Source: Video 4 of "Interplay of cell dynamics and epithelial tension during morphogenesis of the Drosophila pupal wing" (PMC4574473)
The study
The authors film the wing epithelium of living Drosophila pupae, track most of its cells, and combine this with laser cuts, a mutant and a physical model to ask how cell behaviours and mechanical stresses relate to wing shape.

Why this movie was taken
It shows the output of the automatic cell segmentation used for tracking. Pupal wings expressing E-Cadherin:GFP, which marks the apical cell junctions, were imaged on a spinning disk microscope at 25°C; the apical junction plane of the dorsal cell layer was projected, tiles were stitched, and cell edges were detected with a watershed algorithm. White lines are detected cell outlines on black, not raw fluorescence. Single panel. By the paper's convention distal is to the right and anterior up. The caption gives no genotype; probably an unperturbed wild-type wing. The text gives one image every 5 min, from about 16 to 32 h after puparium formation; no clock or scale bar is printed.

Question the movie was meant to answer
What do the individual cells and the whole wing do over this period, in shape, size and arrangement?

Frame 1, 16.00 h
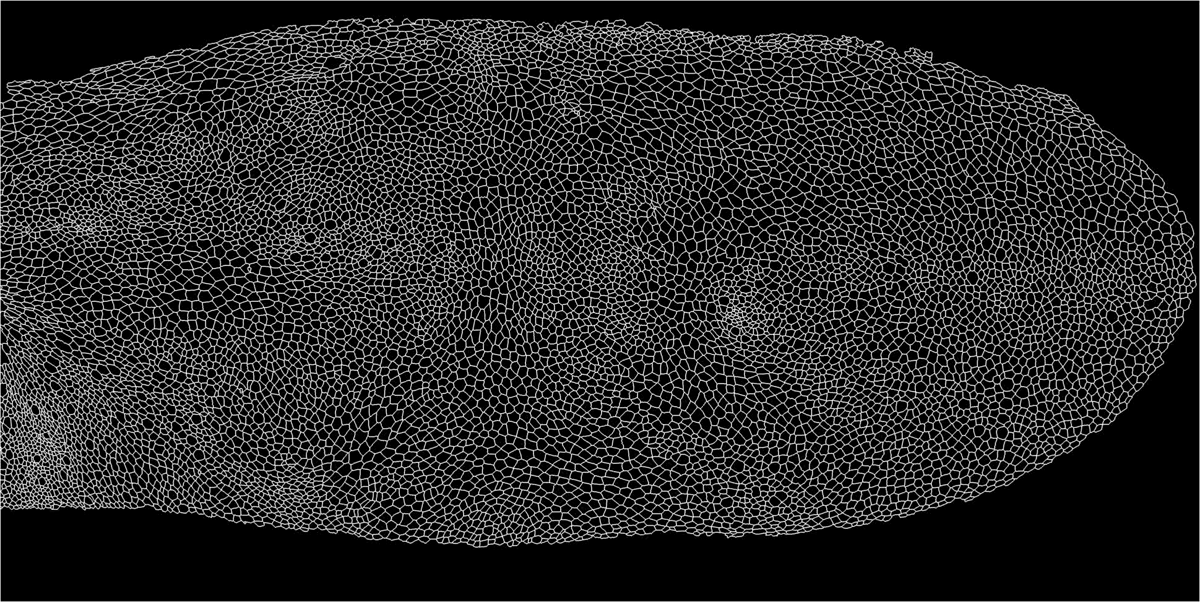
The dorsal wing epithelium is a continuous sheet whose cells adhere through apical E-Cadherin junctions, the belts traced here. Actomyosin pulls on these belts, so cell outlines reflect both each cell's own contractility and the pull of the surrounding tissue. Other work shows that the proximal hinge contracts during these stages while the extracellular matrix protein Dumpy helps anchor the blade margin to the cuticle, putting the blade under tension. The sheet can respond by stretching cells, exchanging neighbours, dividing or extruding cells, and tracking will show how each contributes to wing shape.

At 16 h the blade is still broad, with a blunt, rounded tip, and its cells share no single long axis. Many mid-blade and distal cells are nearly isotropic, irregular polygons, whereas anterior-proximal cells already lie along the proximal-distal axis. Near the hinge, elongated cells fan out from the proximal edge beside a posterior patch of tightly packed, small apices. Contraction could produce this pattern, though tissue curvature flattened by projection would also shrink apices. Large, rounded cells scattered among the small ones are probably rounding for mitosis, but one frame cannot confirm division. Nor can it establish flow or current stress; it gives the starting geometry.

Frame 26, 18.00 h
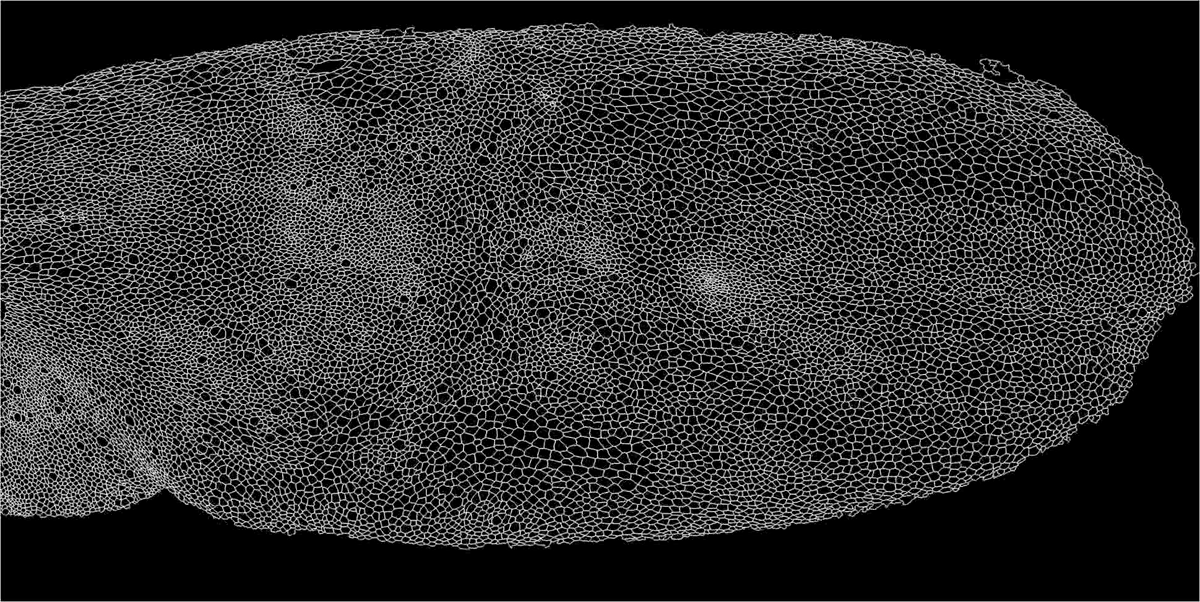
The proximal wing is being remodelled by a wave of cell division together with early hinge contraction. Large rounded apices become common in the posterior hinge by about 17 h, then appear through the proximal and central blade, and finely packed cells increasingly surround them. The same patch of hinge tissue gains well over half again as many cell outlines and the same patch of blade about a third more, without growing to match, so cells are dividing: they round up, then split their apical area between daughters. Division therefore offers a third explanation for the small posterior-hinge apices.

From about 17 h, the posterior margin folds inward where hinge meets blade. The resulting notch deepens beside an oblique band of compressed cells, consistent with local contraction or folding, but apices tilted in projection would also look narrow. Compact landmarks in the mid-blade shift slightly toward the hinge while the tip barely moves, as expected if the hinge pulls against an anchored margin. Many distal cells remain large and polygonal, and cells throughout the blade are only beginning to lie along the proximal-distal axis, so the blade has not yet strongly elongated.

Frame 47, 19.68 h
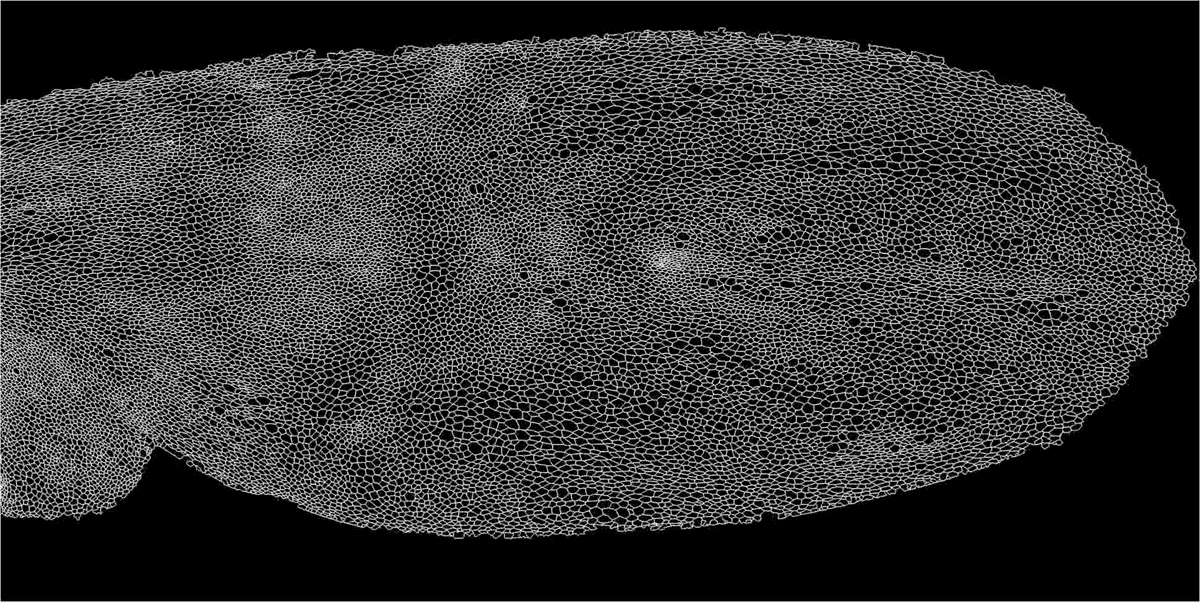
The mitotic wave has moved outward into the blade while hinge contraction begins to stretch cells throughout the wing. Rounded apices largely disappear from the posterior hinge by about 19 h, leaving a fine, fairly uniform mosaic. They now dot the posterior and distal blade, where the large polygonal cells of 18 h are giving way to smaller ones. Division fits this better than constriction alone, because the same blade tissue holds nearly a third more cells in about the same area.

The compact mid-blade landmark drifts steadily toward the hinge while the tip stays put, so the tissue between them lengthens by roughly a tenth. This strengthens the case for hinge pull against distal anchorage. Cells align increasingly along the proximal-distal axis, not only beside the deepening posterior notch but just as strongly in the distal blade, and their average elongation roughly doubles. That stretch exceeds the change in tissue shape, so divisions and neighbour exchanges together probably work against lengthening here. In other pupal wings, rearrangements likewise first favour the anterior-posterior axis [PMC10843330].

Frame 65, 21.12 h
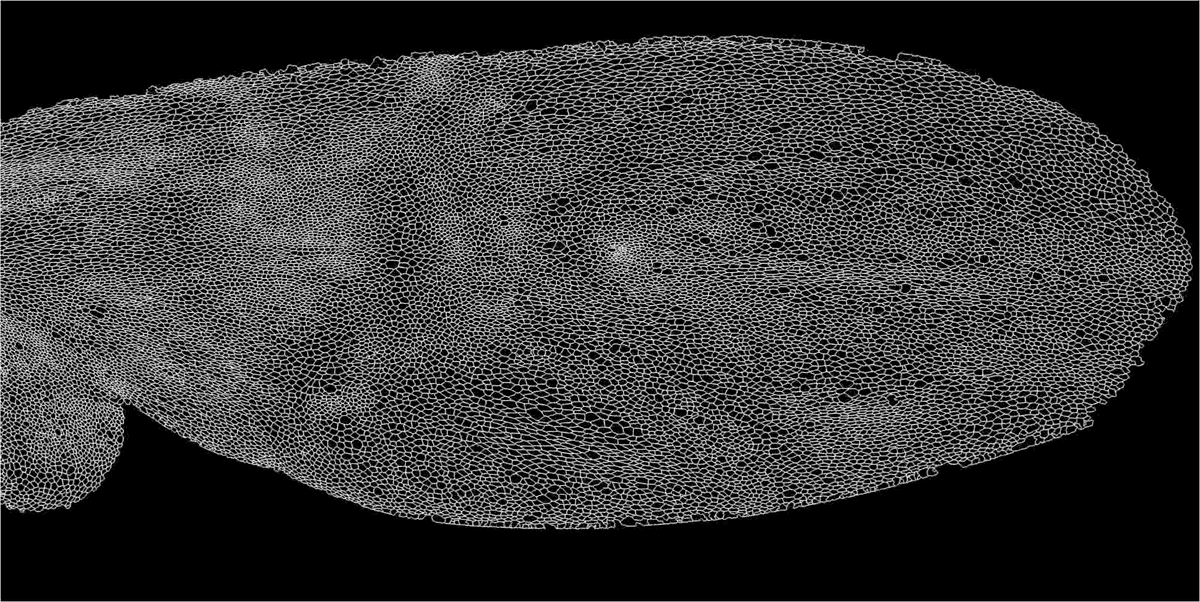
The proximal wing continues to contract and draw the blade with it, while the presumed mitoses thin out patch by patch. The compact mid-blade landmark moves toward the hinge at a nearly constant rate, whereas the tip hardly moves, so the distal tissue between them lengthens by a further 8% or so. Landmarks well inside the hinge travel only about half as far, so the tissue between them and the mid-blade shortens, which argues against the wing simply sliding and locates contraction in the hinge and adjoining proximal blade.

The blade narrows slightly, and more of its cells now lie along the proximal-distal axis, including anterior and posterior rows that were still polygonal. Stretch rises throughout and is strongest in the distal blade, so it is probably passive yielding to tension carried all the way to the anchored margin. Cell elongation accounts for roughly all of the blade's change in shape, leaving little room for neighbour exchanges to lengthen it yet.

A cluster of enlarged apices distal to the notch gives way to small cells by about 20.6 h, and an anterior-distal cluster soon follows, consistent with local bursts of division. Scattered rounded cells remain and the blade still gains about a sixth more cells, so proliferation has not finished.

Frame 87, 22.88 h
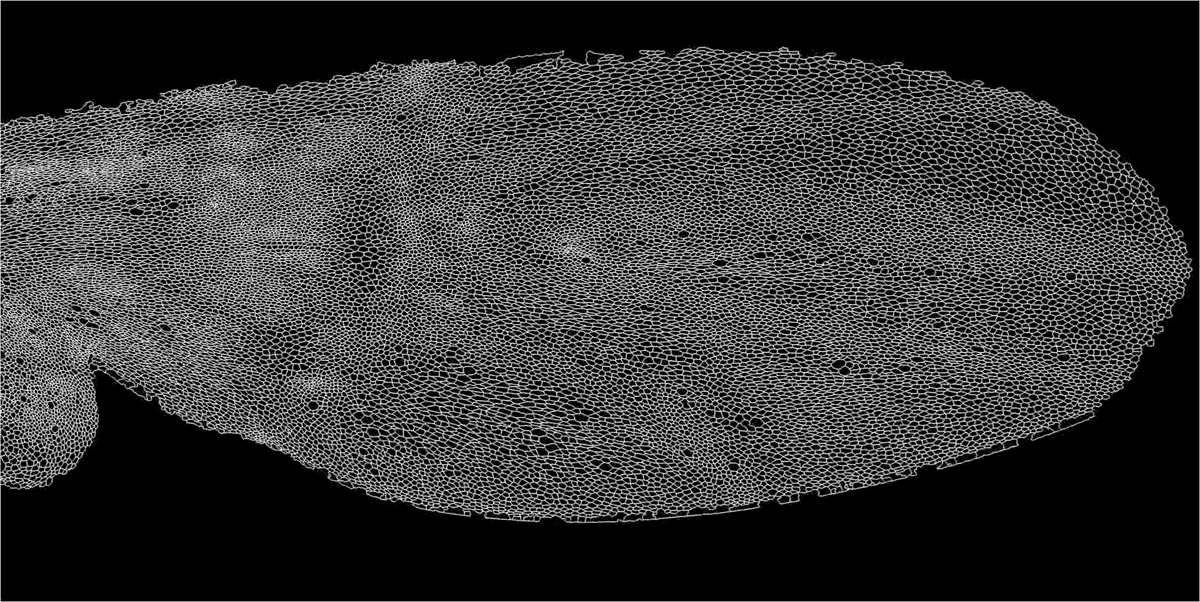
Hinge contraction continues to lengthen the blade, but the blade's cells are reaching the limit of their stretch. The posterior notch moves both proximally and anteriorly, and the hinge measured from it to the anterior margin loses roughly an eighth of its width. The broad blade narrows by only a few percent, within reach of the flickering segmented margin. The mid-blade landmark keeps moving proximally against a nearly stationary tip, so the tissue between them lengthens by another 8-9%, with no sign yet of slackening. Distal cells nevertheless stop becoming longer from about 22 h, while proximal and posterior cells still do. Neighbour exchanges or oriented divisions must therefore begin to carry some of the lengthening.

Presumed mitoses fade through the anterior and distal blade, leaving even polygons, but rounded cells persist in a central strip and the posterior blade, and the blade gains about a tenth more cells. A few enlarged apices appear in the proximal hinge and above the notch by 22.9 h, suggesting late divisions there. Stretching is uneven: posterior cells are the most elongated, whereas anterior-distal cells remain larger and less so. The large-celled crescent near the hinge persists throughout, so it more likely reflects cell differences or local curvature than mitotic rounding.

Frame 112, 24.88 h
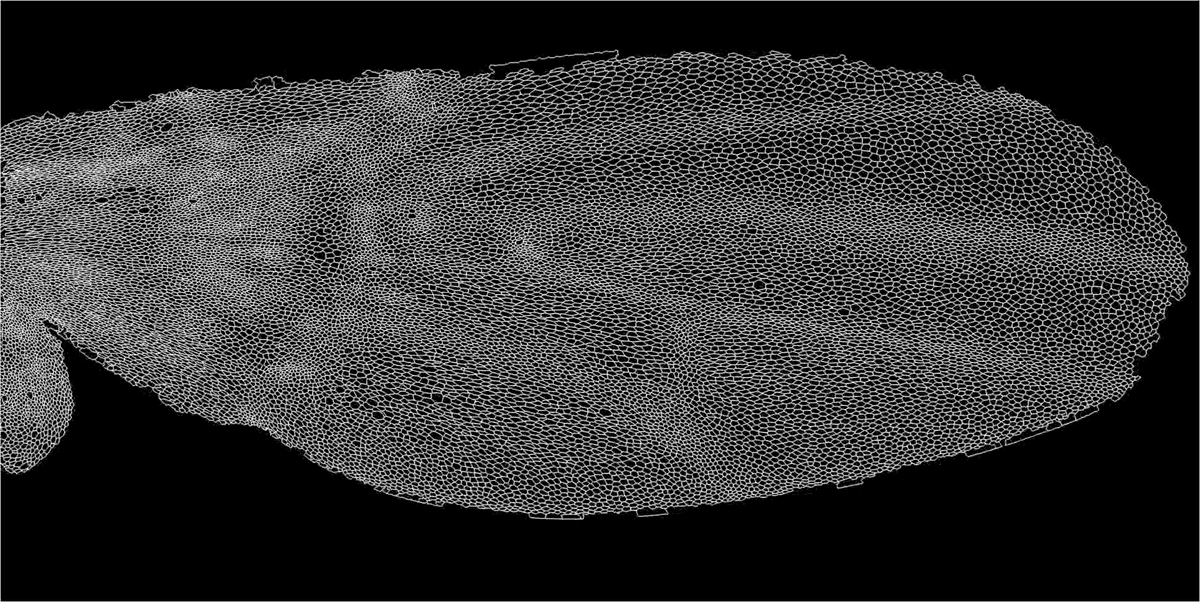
Blade cells are leaving the proliferative phase as prospective veins become clear, and the most distal cells start to relax. Rounded apices almost vanish from the central and distal blade by about 23.8 h, with a few lingering posteriorly and in the hinge, and the blade's cell number rises by only a few percent. Meanwhile, long bands of finer apices sharpen between fields of larger intervein cells, fanning toward the distal and posterior margins. Their paths match longitudinal veins. In other pupal wings, EGFR and Dpp signalling specify vein cells, which narrow apically; that is probably happening here, though the outlines cannot show fate.

The hinge is still pulling. The notch moves further proximally and anteriorly, the hinge beside it narrows by about a fifth, and the tissue between the mid-blade landmark and nearly fixed tip gains about 7%, perhaps slightly more slowly than before. Distal cells become less elongated during this gain, while mid-blade and proximal cells still stretch slightly. With division nearly over, neighbour exchanges are the likeliest way for distal cells to relax without the tissue shortening. The large-celled crescent moves almost as far as the landmark and itself shrinks, so contraction probably lies mainly nearer the hinge. Blade width narrows only slightly.

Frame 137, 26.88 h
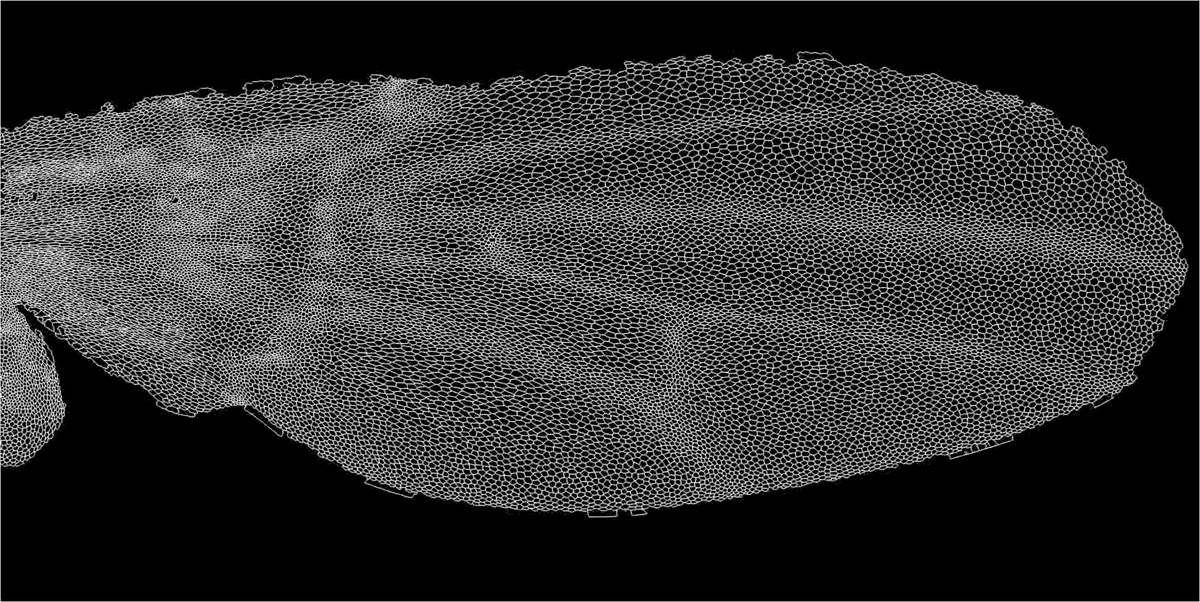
The blade is leaving its phase of rapid stretching while its vein pattern sharpens. The hinge still draws in proximally: the notch moves proximally and anteriorly, and the crescent and mid-blade landmark keep pace with each other. The tissue from landmark to tip lengthens by only 4-5%, against about 7% over the previous two hours, so extension is slowing. Distal cells lose about a quarter of their elongation and mid-blade cells also relax, whereas cells of the proximal blade, nearest the pull, still stretch a little. Blade cell number stays constant, so division has effectively stopped, and neighbour exchange is the likeliest process that lengthens the tissue while relaxing its cells. In other pupal wings, rearrangements turn to favour the proximal-distal axis as cells relax [PMC10843330].

A transverse band of small apices becomes distinct between two longitudinal veins from about 25.5 h, marking the prospective posterior crossvein. In other wings, BMP signalling marks a broad crossvein field from about 18 h, which narrows until about 28 h [PMC8942417]. Where the posterior hinge meets the blade, a shallow bend of the margin becomes a second, concave indentation from about 25.9 h, perhaps through local contraction or folding around a knot of compact cells.

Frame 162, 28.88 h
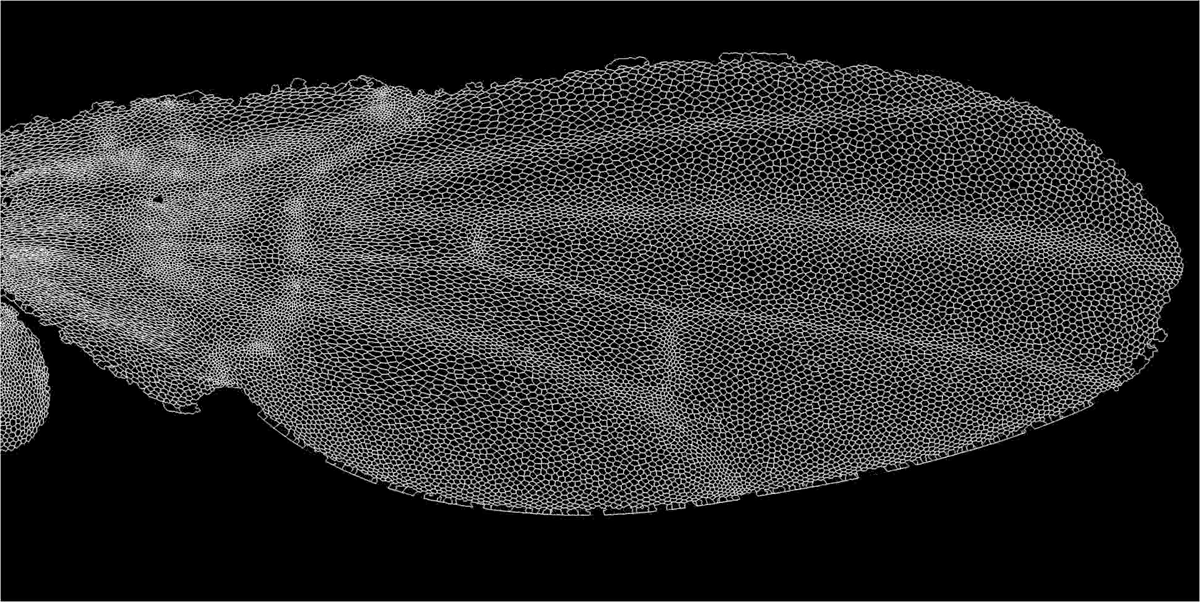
The blade's extension is nearly spent even though the hinge keeps drawing in. The tissue from the mid-blade landmark to the tip lengthens by only about 2%, against 4-5% over the previous two hours. Almost all of that lies between the landmark and the prospective posterior crossvein, because the crossvein and the tip hardly move. Hinge pull is therefore still being absorbed in the proximal blade, where tissue between the hinge boundary and the landmark lengthens by about a tenth, while the distal blade holds its length and width. The distal tissue may have stiffened, or anchorage and hinge pull may now balance; outlines alone cannot tell.

Distal and mid-blade cells continue to become less elongated without the blade shortening, and proximal cells now relax too even as their tissue lengthens. That strengthens the case for neighbour exchanges, because rounded apices remain rare and cell number does not change.

The second posterior indentation, already concave, deepens by roughly a third around a persistent knot of compact cells; local contraction or folding still fits. The landmark has become a short transverse band between two veins, probably the prospective anterior crossvein.

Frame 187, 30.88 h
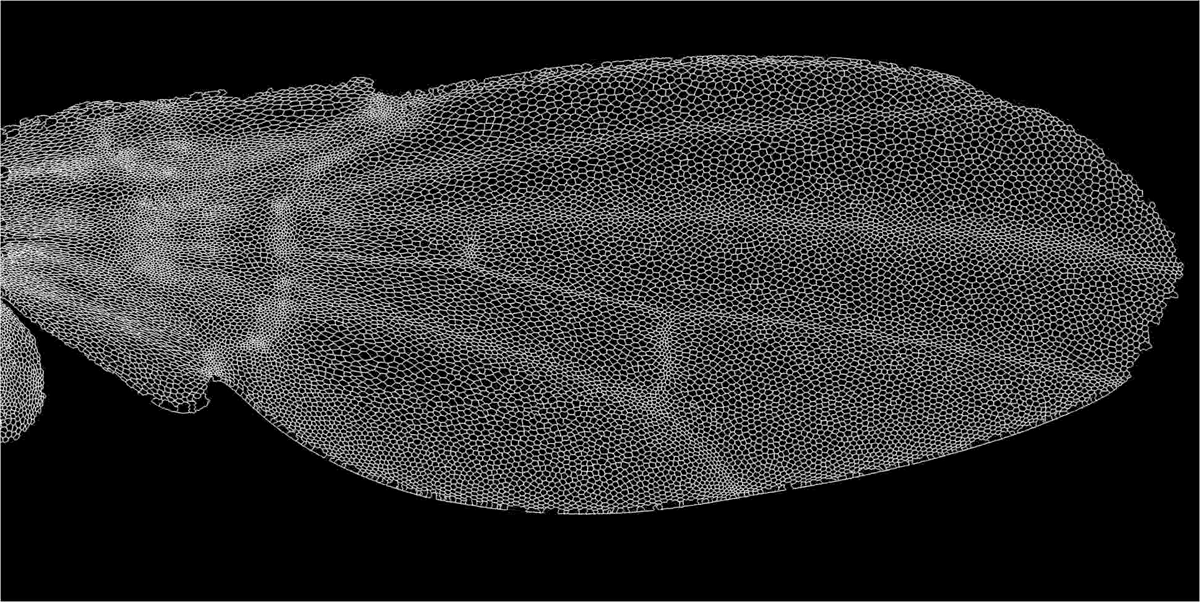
The blade has almost settled into its elongated form, while the hinge and its junction with the blade are still being reshaped. Both prospective crossveins and the distal tissue creep proximally together by small, similar amounts, so the distance from the anterior crossvein to the tip grows by 1% at most, and blade width holds. The compact arc at the hinge-blade boundary moves somewhat further than that crossvein, so the proximal blade still gives a little. Its cells become rounder as it does so, which points to neighbour exchange, not further cell stretching.

The posterior indentation sharpens into a distinct notch, moving proximally and slightly anteriorly around its compact knot. The anterior margin also draws inward beside its own small-celled patch, and the neck between the two small-celled patches narrows by about 3-4%. The arc of small apices stands out more clearly beside larger cells on its hinge side, suggesting local apical constriction or folding.

Blade cells form even polygons, with almost no rounded apices. Other work shows increasingly hexagonal packing before hairs form; packing may be maturing here, but the outlines at this scale do not prove it.

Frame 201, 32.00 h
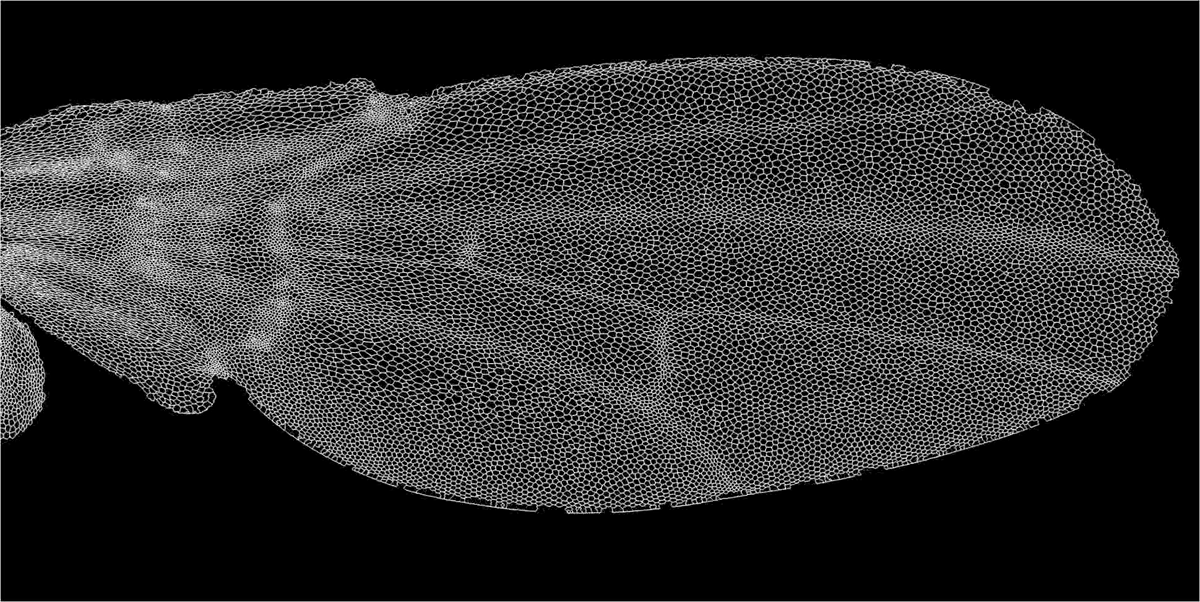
The wing has nearly reached a mechanical standstill. Both prospective crossveins, the tip and blade width move no more than the flickering outline, so the hinge no longer draws the blade out measurably. Hinge pull and anchorage may now balance, or the tissue may have stiffened; without a stress measurement these remain guesses. The compact arc barely shifts, and the knot at the posterior notch no longer travels proximally.

The notch persists as a narrow cleft beside a rounded hinge lobe. Its blade side seems to open in the outlines, but this comes and goes between frames, and in the E-Cadherin fluorescence of the same wing (Video 5) the cleft stays sharp and the margin smooth. The apparent opening is therefore lost edge cells in the segmentation, not a late movement of the tissue.

Blade cells keep their even polygons and show almost no rounded apices, with narrower apices still marking the veins; their number and average elongation hold steady. The elongated shape therefore survives without strongly stretched blade cells, consistent with earlier divisions and probable neighbour exchanges having made much of the deformation lasting.

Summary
The dorsal wing epithelium behaves as a junction-linked sheet, pulled proximally by what is probably hinge contraction while its distal tip stays nearly fixed. At 16 h the blade is broad and many of its cells are irregular polygons. From about 17 to 24 h, rounded apices appear first in the posterior hinge, then across the blade, and the same blade tissue comes to hold more than twice as many cells in about the same area; this is a wave of division. Meanwhile the hinge narrows, a posterior notch deepens, and cells stretch along the proximal-distal axis throughout the blade. The tissue between a compact mid-blade patch and the tip lengthens by roughly half over the movie, mostly before 25 h, while the blade narrows by somewhat over a tenth. Cell elongation peaks at about 23-24 h. It then relaxes, first distally, then in mid-blade from about 25 h and proximally from about 27 h, without the blade shortening, probably through neighbour exchange. From about 24 h, cells along prospective veins have visibly smaller apices than intervein cells. By 32 h shape is nearly stable.

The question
The movie answers much of it. Wing shape is clear: hinge and blade narrow and the blade elongates against a nearly stationary tip (16.00 to 24.88 h), then settles (28.88 to 32.00 h). Cell size and shape are also clear: average blade apical area halves by 21.12 h, elongation rises to 22.88 h and falls to 30.88 h, and small apices mark the veins. Division is shown by rising cell number, which is constant after 24.88 h. Rearrangement is inferred by comparing tissue and cell shape: before about 21 h cells stretch more than the tissue, so divisions and exchanges together oppose lengthening; later they support it, as in other wings [PMC10843330]. Individual exchanges and extrusions were not followed, and outlines cannot establish stress. The times are nominal: the fluorescence movie of the same wing (Video 5) carries a clock about an hour earlier until about 25 h.

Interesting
1. A compact mid-blade patch is present at 16.00 h, long before veins are distinct, and ends as the probable anterior crossvein. In Video 5 it contains one bright E-Cadherin spot throughout, with three more along the third vein. This matches the adult pattern of one campaniform sensillum on the anterior crossvein and three on that vein [PMC7252329], so the patch probably holds that sensillum. Whether it also organises the crossvein is open; sensory-precursor and vein reporters, with precursor ablation, would test this.

2. Between 24.88 and 28.88 h, tissue between the two prospective crossveins lengthens by nearly a fifth, while tissue distal to the posterior crossvein barely changes although its cells lose about half their elongation. Distal cells may exchange neighbours earlier, be stiffer or already be balanced by anchorage. I am fairly sure of the difference, unsure of its cause. Regional laser cuts and tracked exchanges could separate these.

3. A second posterior indentation, around a compact knot, sets off a rounded lobe by 32.00 h, possibly the future alula. The cleft and smooth lobe also appear in Video 5, so they are not segmentation errors, but local contraction and folding remain possible causes. Three-dimensional imaging with labelled myosin, local ablation, and following the lobe to the adult wing would test this.

